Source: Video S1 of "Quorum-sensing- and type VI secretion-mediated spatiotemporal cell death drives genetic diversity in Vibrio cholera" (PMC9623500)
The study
The authors grow colonies of the bacterium Vibrio cholerae on agar and image them over days, to test what quorum sensing and the type VI secretion system (a contact-dependent toxin-injection machine) do in colony development and in the appearance of variant cells.

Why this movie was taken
It is part of the basic description of a growing colony. The strain is not printed in the frames; from the text it is most likely the El Tor strain 2740-80 without further type VI or quorum-sensing mutations. One colony, spotted as 1 µL on LB agar with SytoX dye and kept at 30°C, is shown in three panels. Left: mKO (red), a constitutive fluorescent protein marking live cells. Middle: SytoX (cyan), marking dead cells. Right: SytoX/mKO ratio, colour scale 1 (dark) to 6 (pale yellow). Each frame should be a stitched 3×3 montage, maximum projected in z. Printed clock 8 h to 57 h, 34 frames, so about 1.5 h apart if evenly spaced. No scale bar.

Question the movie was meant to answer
Where and when are live and dead cells found in the colony as it grows?

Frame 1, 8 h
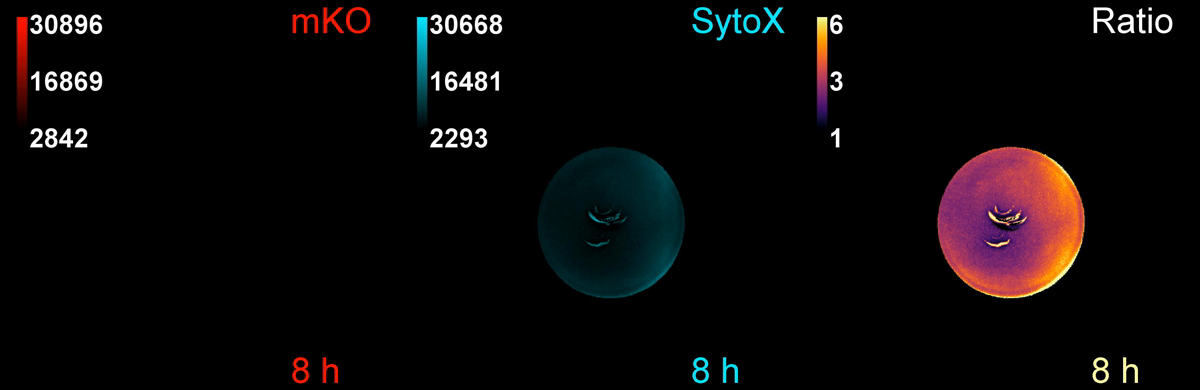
The system is a dense community of *Vibrio cholerae* growing from a 1 µL drop on nutrient agar. Nutrients reach the cells from below and oxygen from above, so crowding should eventually create zones where growth, starvation and death differ. From other work, these cells sense their density through secreted autoinducers (quorum sensing), and their type VI machine stabs toxins into neighbours, though kin normally survive because they carry the matching immunity proteins. The experiment asks where and when cells live or die as the colony matures. Live cells make mKO constitutively, while SytoX stains DNA only where membranes have failed, or DNA already released.

At 8 h the colony is a young, smooth-edged disc, probably still close to the footprint of the drop. Its mKO is below the display floor, which probably reflects a thin layer of cells with little mature fluorophore rather than absence of live cells. SytoX is faint, somewhat stronger along the rim and one flank, so there is no sign of widespread death. The ratio of about 2 to 6 should not be read as dead cells outnumbering live ones, since the mKO denominator is so small; the sharp central arcs look optical and the flank asymmetry may be too.

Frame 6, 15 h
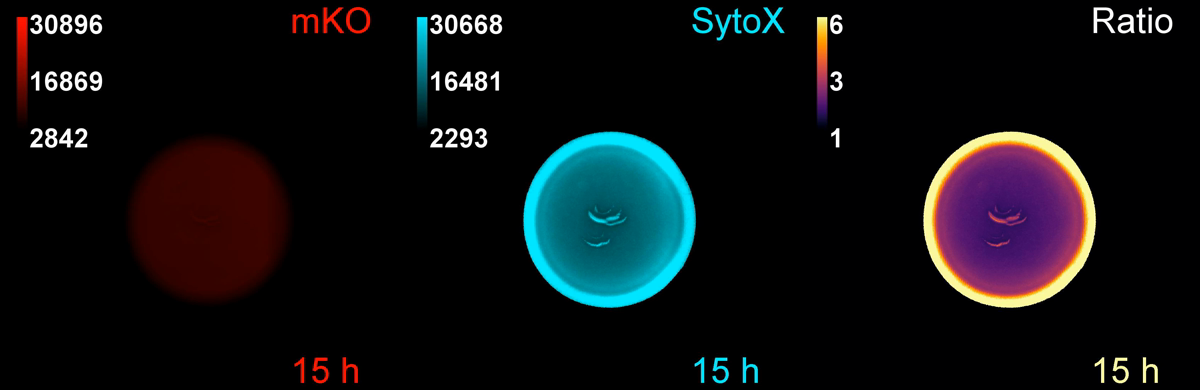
The colony is growing outward, and a ring of dead cells is building up in the territory it has just colonised. The colony barely spreads until about 9 h, then widens to roughly a sixth beyond its starting diameter. SytoX marks the edge from about 11 h and is at or near the display ceiling around it by 15 h. The ring's inner border stays close to the 8 h footprint while its outer border advances, so death follows the new growth rather than eating inward.

Live cells are accumulating too: mKO is now visible across the disc, fading at the margin. Interior SytoX also climbs, roughly threefold, so some membrane failure or DNA release accompanies growth there. mKO rises proportionally more, so the central ratio eases only from just under 3 to a little above 2. The thin rim inflates its own ratio, but SytoX itself has climbed steeply there.

Edge cells usually have the freshest nutrients, so simple starvation seems unlikely. In other work on strain 2740-80, rim death is attributed largely to type VI killing of kin and nearly disappears in mutants locked in the low-density quorum-sensing state [PMC11573629]. That fits this ring, but autolysis or easier dye access could contribute, and this movie alone cannot separate them.

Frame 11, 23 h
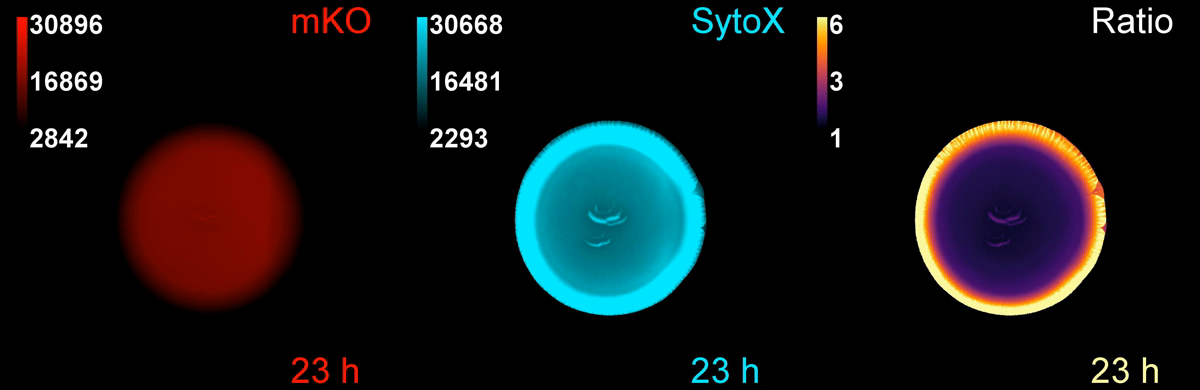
The colony is still spreading, by about a tenth in diameter, but its edge is no longer uniform: some newly formed margin now carries fewer dead cells. Until about 18 h the rim stays almost evenly saturated with SytoX, and its inner border hardly moves as the outer one advances, again placing death in newly colonised ground.

At about 20 h a narrow SytoX-poor notch opens at one point on the edge. By 23 h it has become an outward-widening wedge that bulges slightly, with a smaller one nearby. A fan that widens as the front advances is typical of one lineage expanding, so the wedge is probably founded by a variant that kills or lyses less.

Fine radial streaks now fringe the outer edge, perhaps unequal lineages or physical grooves. The ratio drop on the arc beside the wedges is abrupt and coincides with a small shift of the whole colony, so it should not yet be read as less death there; the SytoX-saturated band on that arc is still broadening.

Inside, mKO nearly doubles while SytoX rises only by about a fifth, so the central ratio falls to about 1.5: live biomass and mature fluorophore are accumulating without matching death.

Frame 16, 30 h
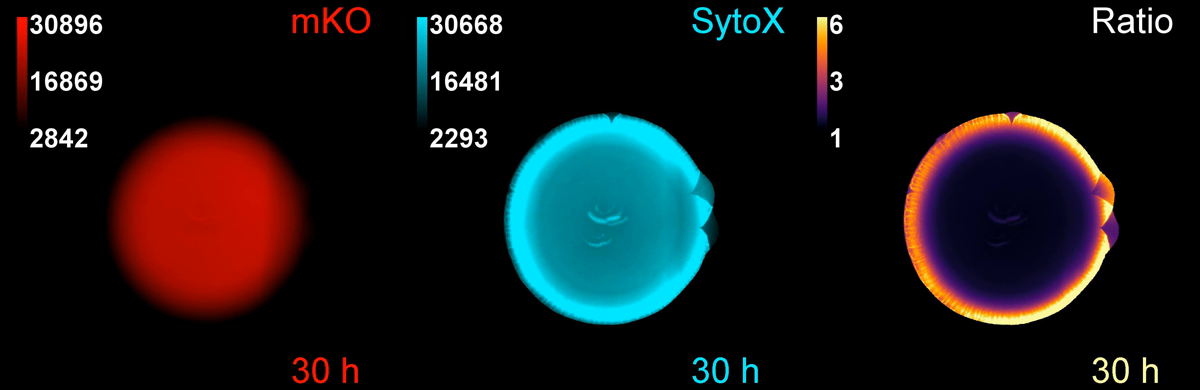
Variant lineages are probably taking over parts of the front, because SytoX-poor sectors widen as the colony gains another tenth in diameter. The first two wedges spread from nearly fixed tips and bulge ahead of the flanking rim. A third notch appears as a speck on the edge at about 24 h and opens into a wedge by 30 h, while the opposite flank starts to show small low-ratio patches, one already a tiny wedge, at its edge.

The two older sectors keep sharp borders and different ratios, roughly 4–5 and 2, suggesting independent founders with different degrees of reduced death. Losing fewer cells would leave more to divide, which could explain the bulging, though faster spreading in a thinner layer could add to it. In other work, sector variants of strain 2740-80 commonly lock quorum sensing in its low-density state through *luxO* or *hapR* mutations [PMC11573629]; only sequencing could show that here.

The remaining rim is still SytoX-rich, but its saturated band is broadest at about 24–26 h and then narrows, because the inner border, fixed until now, starts to follow the outer one outward. Ground killed early therefore loses signal, through live regrowth over it, DNA breakdown or dye loss. The ratio falls lastingly only on the flank opposite the first wedges; the arc beside them is back near the ceiling. Interior mKO keeps climbing with little SytoX change.

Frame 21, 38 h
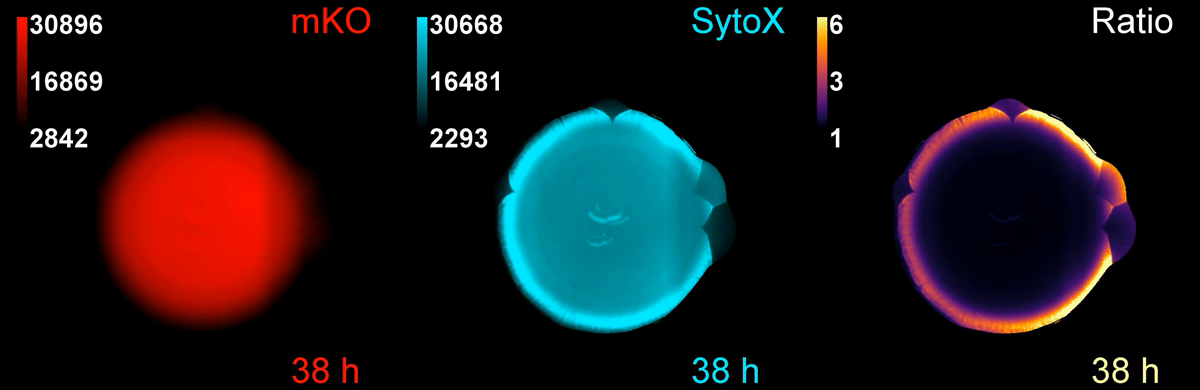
Variant lineages are displacing SytoX-rich parental growth at the front. The two neighbouring sectors widen until they meet at about 33–35 h, cutting the parental wedge between them off from the edge. The third sector broadens into a bulging cap, and the small notch on the opposite flank, a clear wedge from about 32 h, bulges in turn. Independent origins around the rim suggest repeated selection for variants, probably because fewer deaths leave more cells to divide.

Faint mKO now extends into the bulges, so live cells fill them, and their low ratio is not just an empty margin. The first-opened sector of the pair still has the higher ratio, above 4 against less than 2 next door near the edge, supporting distinct founders.

The remaining parental ring still contains many dead cells, but its bright SytoX band keeps narrowing from inside. Its ratio falls along the flank opposite the paired sectors, where mKO at the rim roughly doubles, so live growth is probably thickening there; DNA breakdown or dye loss could also lower SytoX. The arcs on either side of the pair stay near the ratio ceiling, so the parental front is not declining in step around the colony.

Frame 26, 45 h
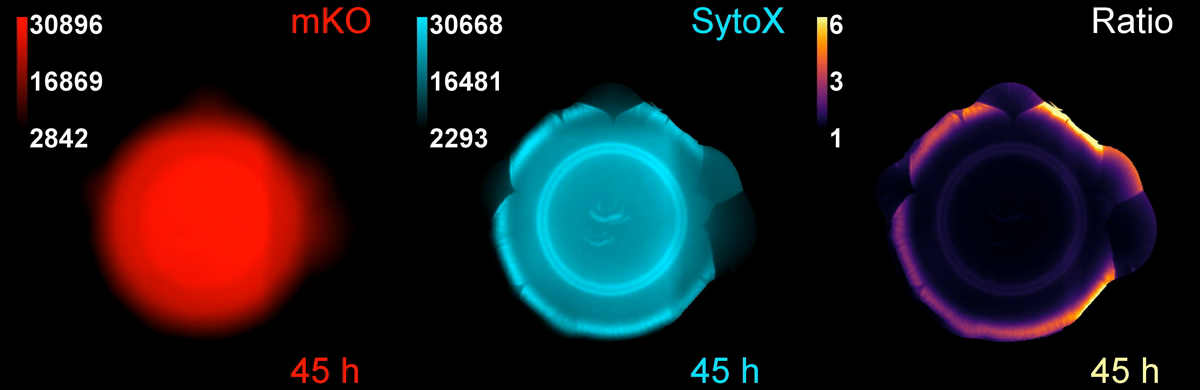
A second, separate phase of death has begun inside the colony, among older cells whose SytoX had stayed moderate and nearly level. A faint SytoX ring appears at about 41 h roughly three-fifths of the way out, intensifies by 44 h and is a double band by 45 h. It arises in place around the whole circumference while the rim band keeps narrowing, so rim death is not spreading inward.

The ring is concentric with the original colony and lies just inside its 8 h outline, where cells are old and, if the drying drop concentrated cells at its edge, unusually crowded. Such near-simultaneous onset suggests that local conditions, such as nutrients, oxygen or waste, crossed a threshold. Starvation need not be the killer: in other work, this central phase persists in low-density-locked mutants but not in a *hapR* mutant that also lacks type VI [PMC11573629], so a local cue could be releasing type VI killing. mKO at the ring is not clipped and does not fall, and the ratio reaches only about 1.5, so many live cells probably persist.

At the front, all four major sectors enlarge and bulge further, and small notches cut the remaining parental rim, possibly new variants.

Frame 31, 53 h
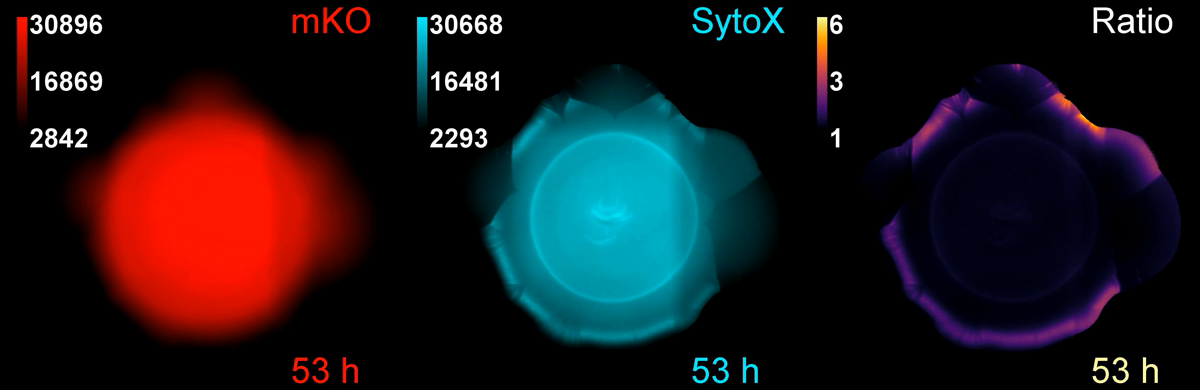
The second phase of death now sweeps inward through the old interior as a wave. The inner edge of the double band gathers speed as it moves toward the centre, leaves only a small SytoX-poor core by 50 h and closes by about 51–53 h. The outer edge, a thin line, creeps outward at an even, much slower pace, widening the ring by only about a tenth.

An inner front that accelerates suggests that the last cells cross a starvation, oxygen or waste threshold almost together, since killing passed from neighbour to neighbour at a fixed rate should not speed up. Type VI injection could still be how cells die once the threshold is passed, with DNA released as they lyse; a diffusing lytic signal or changing dye access could look similar. SytoX dims behind the wave, perhaps through DNA degradation or dye loss. The ratio stays near 1, and mKO, clipped in the centre but measurable at the ring, does not drop as the wave passes, so many live cells probably persist, although stable mKO could outlast some deaths.

Variant sectors keep bulging and gaining mKO, while the parental rim's SytoX and ratio fall. The higher-ratio sector also drops, but still differs sharply from its neighbour. A short SytoX-rich streak surfaces at the tip of one sector's cap at about 51 h, perhaps a sublineage with more death or a physical groove.

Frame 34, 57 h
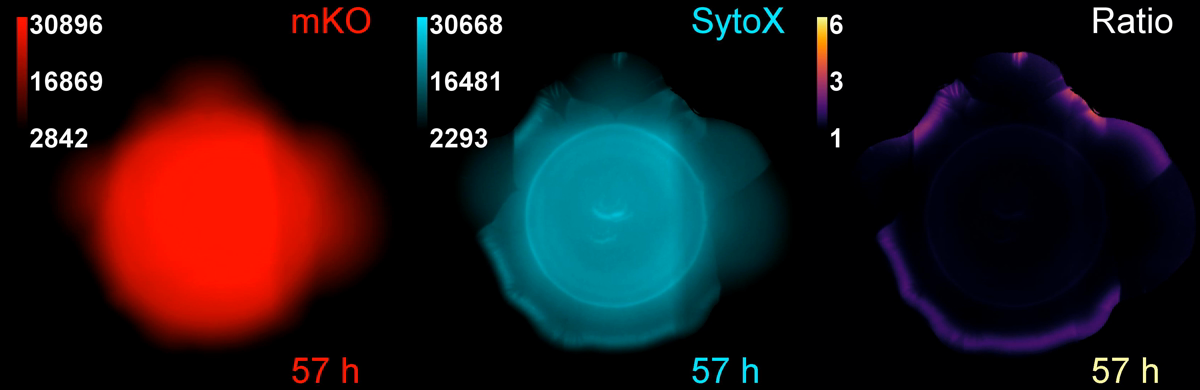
With the inward wave of death complete, its fresh-lysis signal is fading while variant lineages keep outgrowing the parental front. SytoX across the old interior falls back almost to its level before the wave, and the ratio stays near 1, as if the burst of dying was brief and its DNA is degraded or dye lost; clipped mKO means continued survival there is likely rather than measured. The thin outer line still creeps outward at its earlier pace, widening the ring by a further 6–8%, so a slower band of death or DNA release probably follows a moving starvation or waste boundary.

At the front, the bulging sectors advance roughly two to three times as far as the remaining parental rim and most gain mKO, which supports a lasting growth advantage. The rim's SytoX and ratio decline further without disappearing. The border between the paired sectors persists, but the higher-ratio sector has fallen to about 1.5 near its edge against about 1 next door, so the contrast that set them apart is fading, whether from fewer deaths or a thicker live layer. The SytoX-rich streak at one cap's tip lengthens outward as the cap grows, as expected of a lineage or a groove carried by the front. Sequencing would still be needed to identify the mutations.

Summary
The *Vibrio cholerae* colony grows outward from its drop while live cells accumulate inside and death appears in two separate phases. At 8 h mKO is below the display floor and SytoX is weak. From about 11 h dead cells build up in newly colonised ground, and by 15–23 h they form a SytoX-rich rim outside the 8 h footprint, broadest at about 24–26 h and narrowing afterwards. Heavy loss at the front would favour any lineage that dies less, and SytoX-poor sectors open there from about 20 h. They widen, bulge and gain mKO, as expected if more cells survive to divide, and four major ones are present by 38 h. From about 41 h a second phase begins just inside the old footprint and sweeps inward with increasing speed, closing at 51–53 h, while its thin outer line creeps outward. By 57 h SytoX fades in the interior and the remaining rim, and the sectors lead the front. In other work on strain 2740-80, type VI killing of kin drives rim death, and variants locked in low-density quorum sensing escape it [PMC11573629]; no mutant tests that here.

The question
The movie answers this clearly for the location and timing of death, and partly for live cells. Dead cells first concentrate in the expanding rim (15 and 23 h), then in an interior ring and inward wave (45 to 53 h). Sectors stay comparatively SytoX-poor (38 to 57 h). Live signal is strongest and rises longest in the interior, fades toward the margin, and later extends into the sectors. Limits are clipping of rim SytoX and late central mKO, a straight tile seam across one side that alters brightness, maximum projection that hides depth, and stable mKO or lingering DNA that may outlast events. The ratio is not a dead-cell fraction. One colony cannot show reproducibility or cause.

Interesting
1. Both death phases respect the original footprint: until about 24 h the early rim's inner border matches the 8 h colony's outline, and the later ring forms concentric with it at about 94% of its radius. Founding cells may differ in density, age or physiology from later growth. The match is clear, its cause uncertain. Vary drop size and map growth, oxygen, pH and nutrients.

2. The interior wave's two fronts behave differently: the inner one accelerates and crosses the core within about 10 h, while the outer one creeps evenly, widening the ring by only about a fifth by 57 h. Cells could be crossing a starvation or waste threshold, or responding to a lytic signal; other work implicates type VI in this phase too [PMC11573629]. The movement is fairly certain, the mechanism a guess. Shift nutrients or oxygen mid-wave and compare toxin and injection-machine mutants.

3. Neighbouring sectors keep different ratios across a sharp border for more than a day, about twofold or more apart near the edge from 30 to 53 h and converging by 57 h, probably reflecting separate mutations with different death rates. I am moderately confident, since thickness affects the ratio. Sequence and re-spot isolates, count viable cells, and compete them with the parent.

